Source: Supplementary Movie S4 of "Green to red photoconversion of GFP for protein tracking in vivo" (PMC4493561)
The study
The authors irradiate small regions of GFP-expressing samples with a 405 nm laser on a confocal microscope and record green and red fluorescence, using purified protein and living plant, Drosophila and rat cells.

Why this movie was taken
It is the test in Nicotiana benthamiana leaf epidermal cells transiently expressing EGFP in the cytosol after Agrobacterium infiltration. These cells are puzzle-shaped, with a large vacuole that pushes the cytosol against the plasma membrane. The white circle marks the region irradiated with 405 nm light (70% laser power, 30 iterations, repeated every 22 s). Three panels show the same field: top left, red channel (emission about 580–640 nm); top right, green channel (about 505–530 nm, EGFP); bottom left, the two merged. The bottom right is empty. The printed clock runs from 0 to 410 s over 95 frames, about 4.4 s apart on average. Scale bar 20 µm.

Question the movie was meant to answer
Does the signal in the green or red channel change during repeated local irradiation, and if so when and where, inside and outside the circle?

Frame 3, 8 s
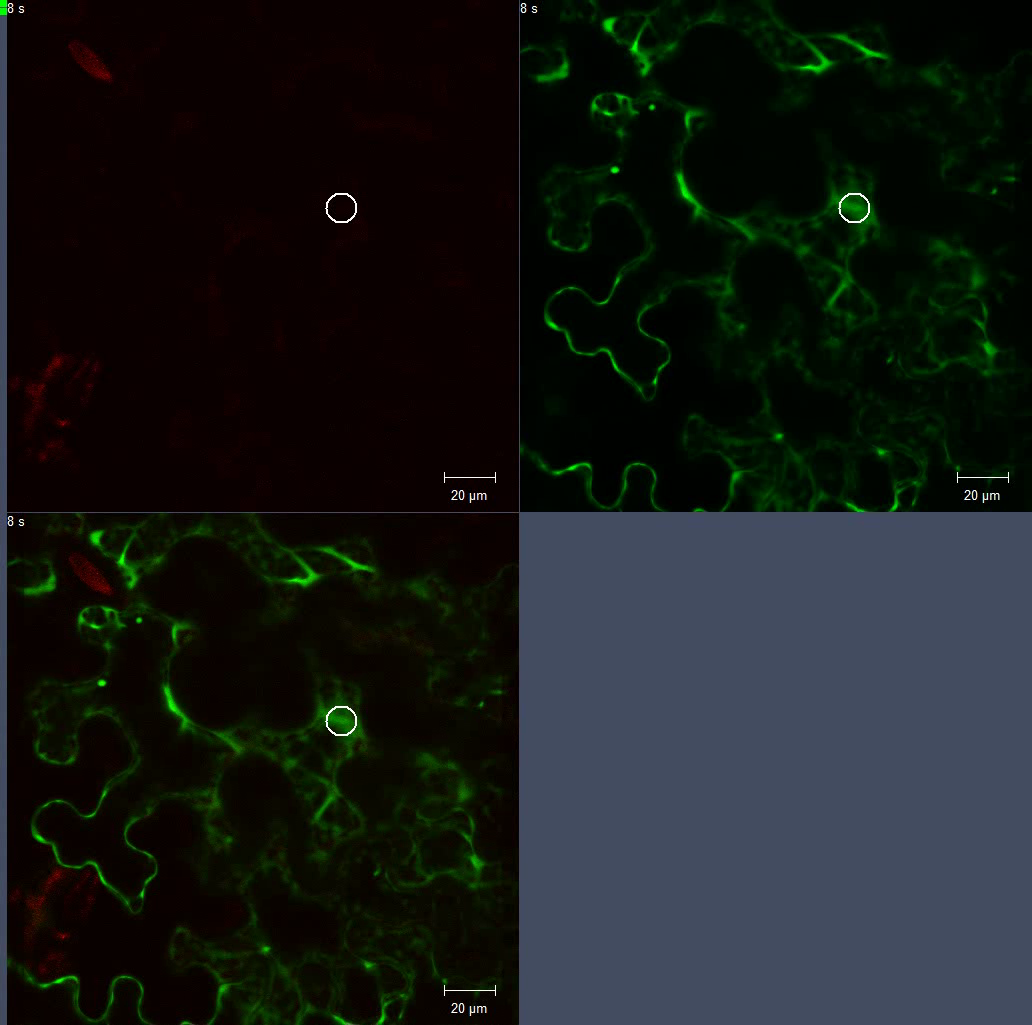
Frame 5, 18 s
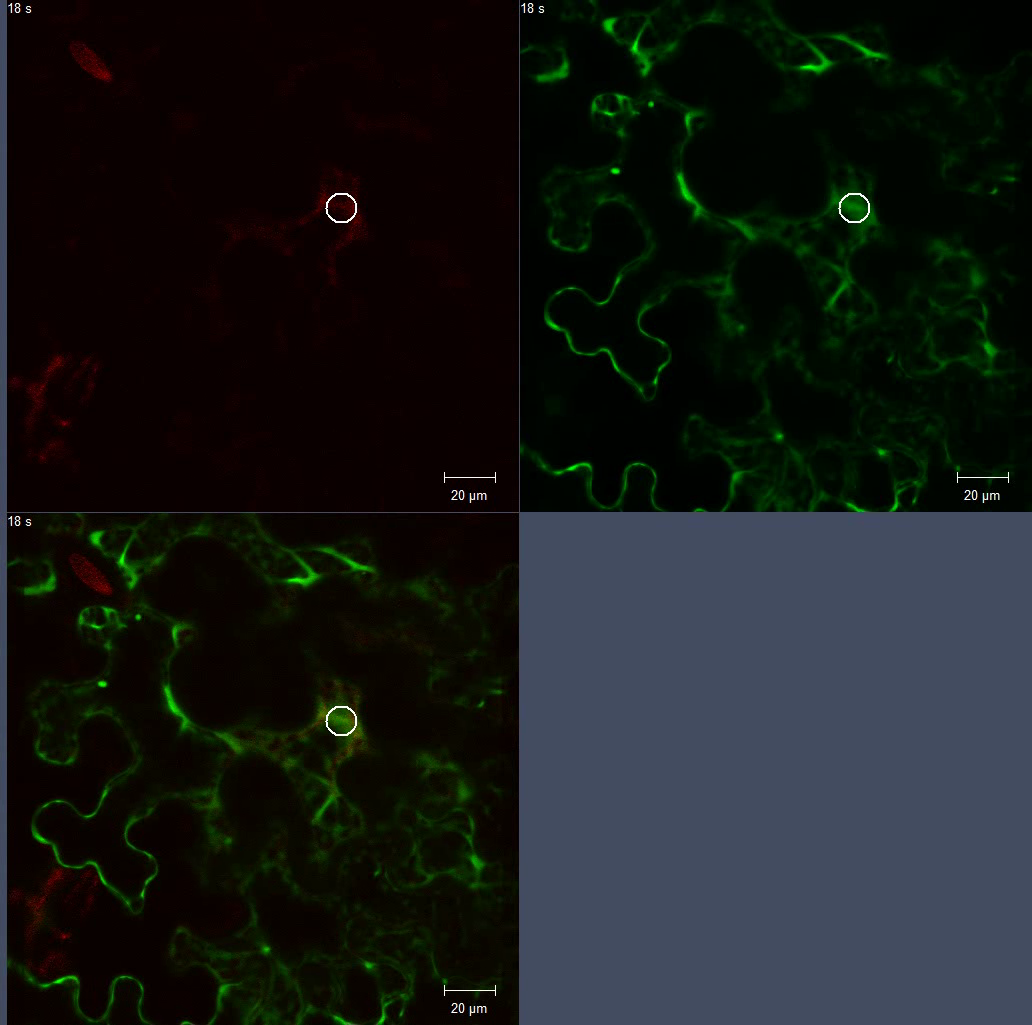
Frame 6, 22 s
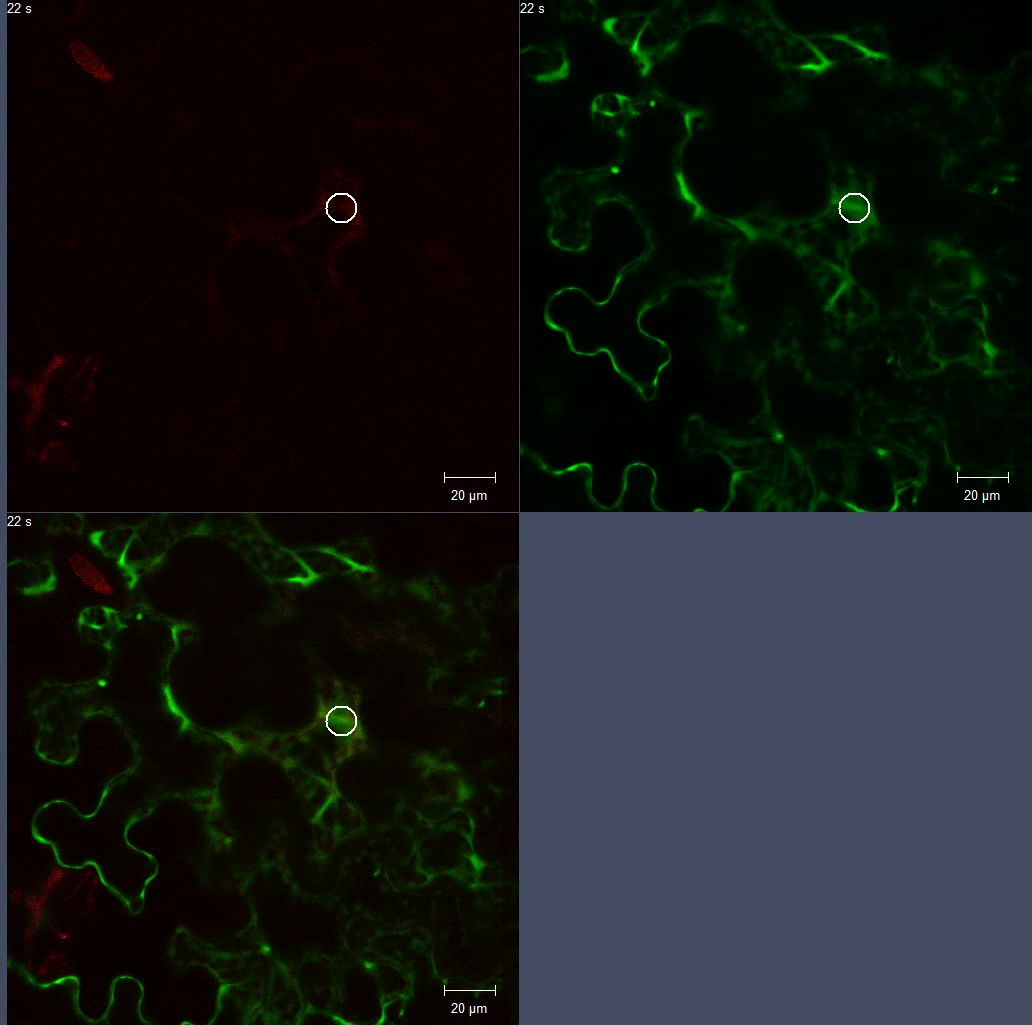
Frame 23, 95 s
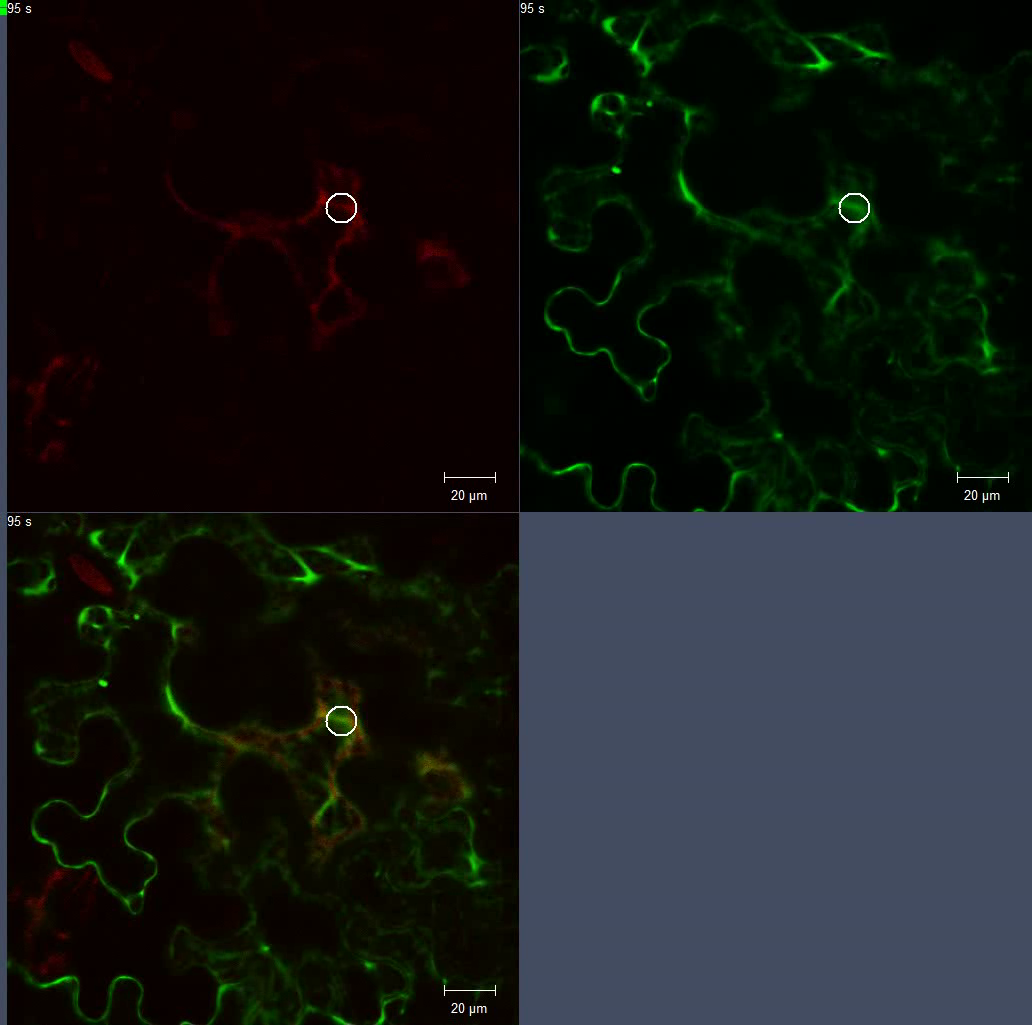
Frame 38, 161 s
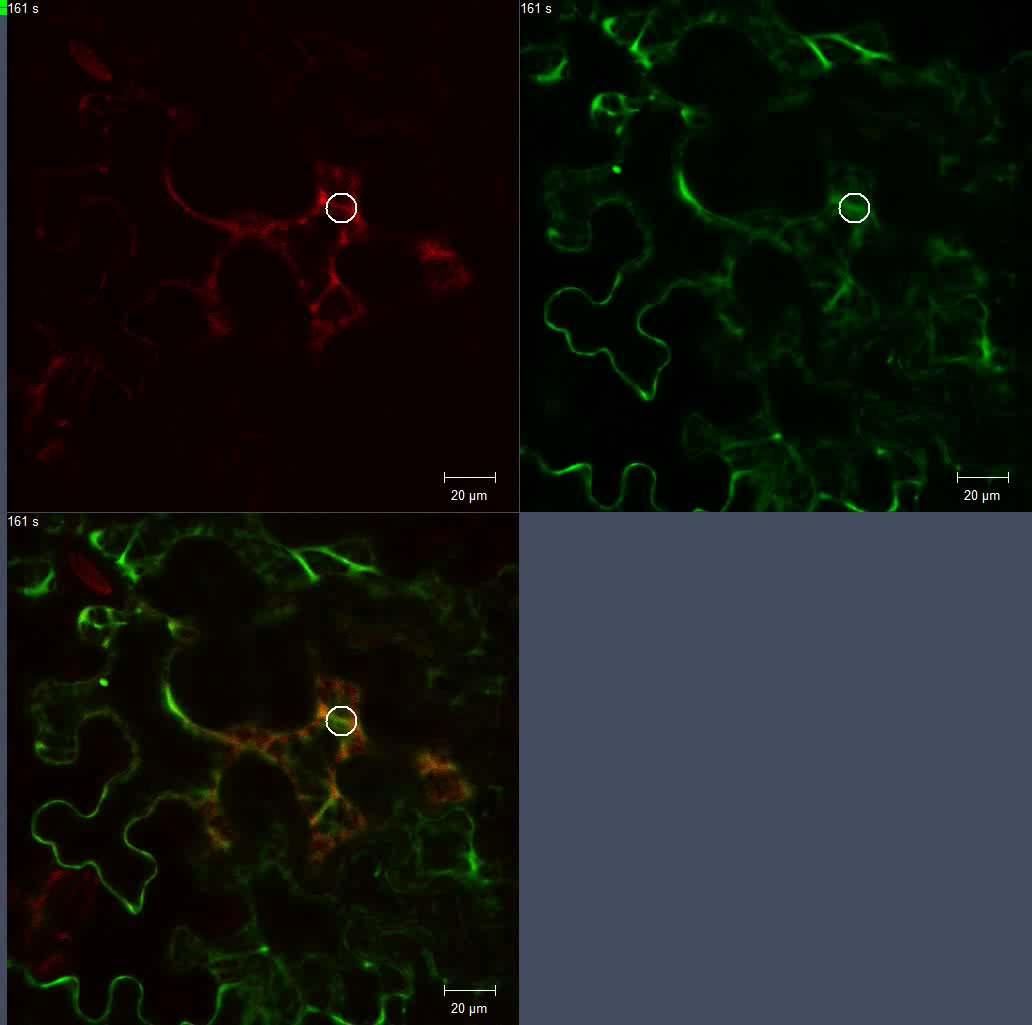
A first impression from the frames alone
405 nm pulses make red-emitting protein from EGFP in a living leaf cell, in steps that add up. The frames show no red above background to 8 s, strong red by 14 s, then repeated rises that keep the roughly 22 s pulse rhythm (notably 36, 57, 79, 145 and 210 s). EGFP-bright lower-edge cells scanned in the same way gain no red, and the autofluorescent bodies do not brighten, so bleed-through, scanning and detector gain are poor explanations. EGFP reddening is known from other work under photo-oxidation or low oxygen. Here it occurs in a leaf with no oxidant added according to the background. That EGFP itself is the source is an inference: light-induced autofluorescence of other cytosolic material is not excluded by this movie alone.

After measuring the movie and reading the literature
Violet light turns EGFP red in leaf cells
Each pulse of violet light on a small spot of one leaf cell makes some green fluorescent protein glow red, and the red signal spreads and builds up along the cell, which is what the source paper reports.

When a small spot of cytosol in a Nicotiana benthamiana epidermal cell is hit with 405 nm light, red fluorescence appears there at once. In the circle it is 13 display units through 8 s and 67 at 14 s. Rises follow every five frames, about 22 s: 19 of 19 are positive in the circle and in the cytosol around it, and green falls at 19 of 19. Between pulses the red declines but not to its starting level, so the baseline climbs from 13 to 80 in the circle and from 15 to 120 in the ring. The first reader's observation holds. One refinement: circle red is highest at 253 s and ends at 43, so the lasting increase is mainly elsewhere in the cell.

The interpretation is supported, though two tests cannot be run on this movie: a leaf without EGFP, and a spectrum. Two of two EGFP-bright regions at the lower edge gain no red and the autofluorescent bodies fade, so gain, bleed-through and scanning fail as causes. For leaf autofluorescence the answer comes from elsewhere: purified EGFP in Movie S1 turns red on irradiation, 17 to 99 in one step, and the text reports no red in irradiated plant cells lacking GFP. Red appeared on irradiation in 3 of 3 other movies.

Spread within the cell is inferred. After the third and fourth pulses, loss near the spot is roughly matched by gain elsewhere (53 against 42, 47 against 41), but after the first it is not (66 against 21), so movement out of the plane, the display floor or some loss of red also counts. Late, weak red also appears in upper strands not joined to the irradiated area in this plane and in an upper-right patch in S3; its origin is unknown.

None of this is new. It is the source paper's title claim, and Fig. 5b shows this same field at 0 s, 14 s, 2 min and 7 min. Fig. 2 gives the spectrum and a successive-irradiation curve, Fig. 4c a green and red time course. That no added chemical or special environment is needed is also its stated point, and later redding work cites it. Only the trace for this movie is unplotted.

A side note: green dips and partly recovers at pulses far from the circle, -13% in the upper strands at 19 of 19 pulses. Stray 405 nm light switching EGFP dark is one possible cause, scan or laser timing another; neither was tested. Green loss should not be read as a measure of conversion.

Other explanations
Light-induced autofluorescence of other cytosolic material: about 0.03. For: no uninfiltrated leaf movie. Against: purified EGFP does it (1 of 1 movie); the paper's text says plant cells without GFP gave no red.
Green bleed-through or gain change: below 0.01. Against: red rises as green falls at 19 of 19 pulses; 2 of 2 green-bright lower-edge regions gain nothing.
Imaging scan alone: below 0.01. For: upper strands in S4 (13 to 30) and the upper-right region in S3 (0 to 11, mostly one bright patch at right) gain late red outside the circle. Against: flat before the first pulse, strongest near the spot, pulse-locked; the paper saw no red form from 488 nm alone.
Compression, focus or overlay artefact: below 0.01 for the main effect; 12-frame compression rhythm against 5-frame pulse rhythm.

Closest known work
PMC4493561 (source, opened in full): same movie, same claim. Left over: only a pulse-by-pulse trace of this movie, which adds no new idea.
PMC7405548 (opened, passages): mechanism of EGFP oxidative and low-oxygen redding, purified protein, 470 nm; cites the source paper for plants, insect and mammalian cells; oxidative red form 575/607 nm, near the source's 612 nm emission.
PMC6829896 (opened, passages): EGFP and EYFP oxidative redding and bleaching; no leaf cells in the passages read.
PMC4575167 (opened, passages; abstract): GCaMP green-to-red in insect and mammalian cells at 450-500 nm, enhanced in low oxygen; different sensor and light.
PMC4169462 (opened, passages): reversible GFP photoswitching disturbs FRAP; bears only on the green dip.

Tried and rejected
Bleed-through (green-bright lower-edge regions flat in red), autofluorescence (falls), compression rhythm (12 frames against 5), overlay fault in frame 35, clipping (at most 0.7% of pixels). Background rises slightly, 10.2 to 12.1. Strict conservation of red between pulses: fails after the first pulse, approximately holds after pulses 3 and 4, then late gains exceed losses, partly because faint red crosses the display floor and keyframes add jumps (inference). Distant green dip: height, distance and red gain together explain 80% in a linear fit, which does not separate stray light from scan timing. Late red in the upper strands of S4 and the upper-right patch of S3: cell identity cannot be told, so neither spread between cells nor stray-light conversion is claimed.

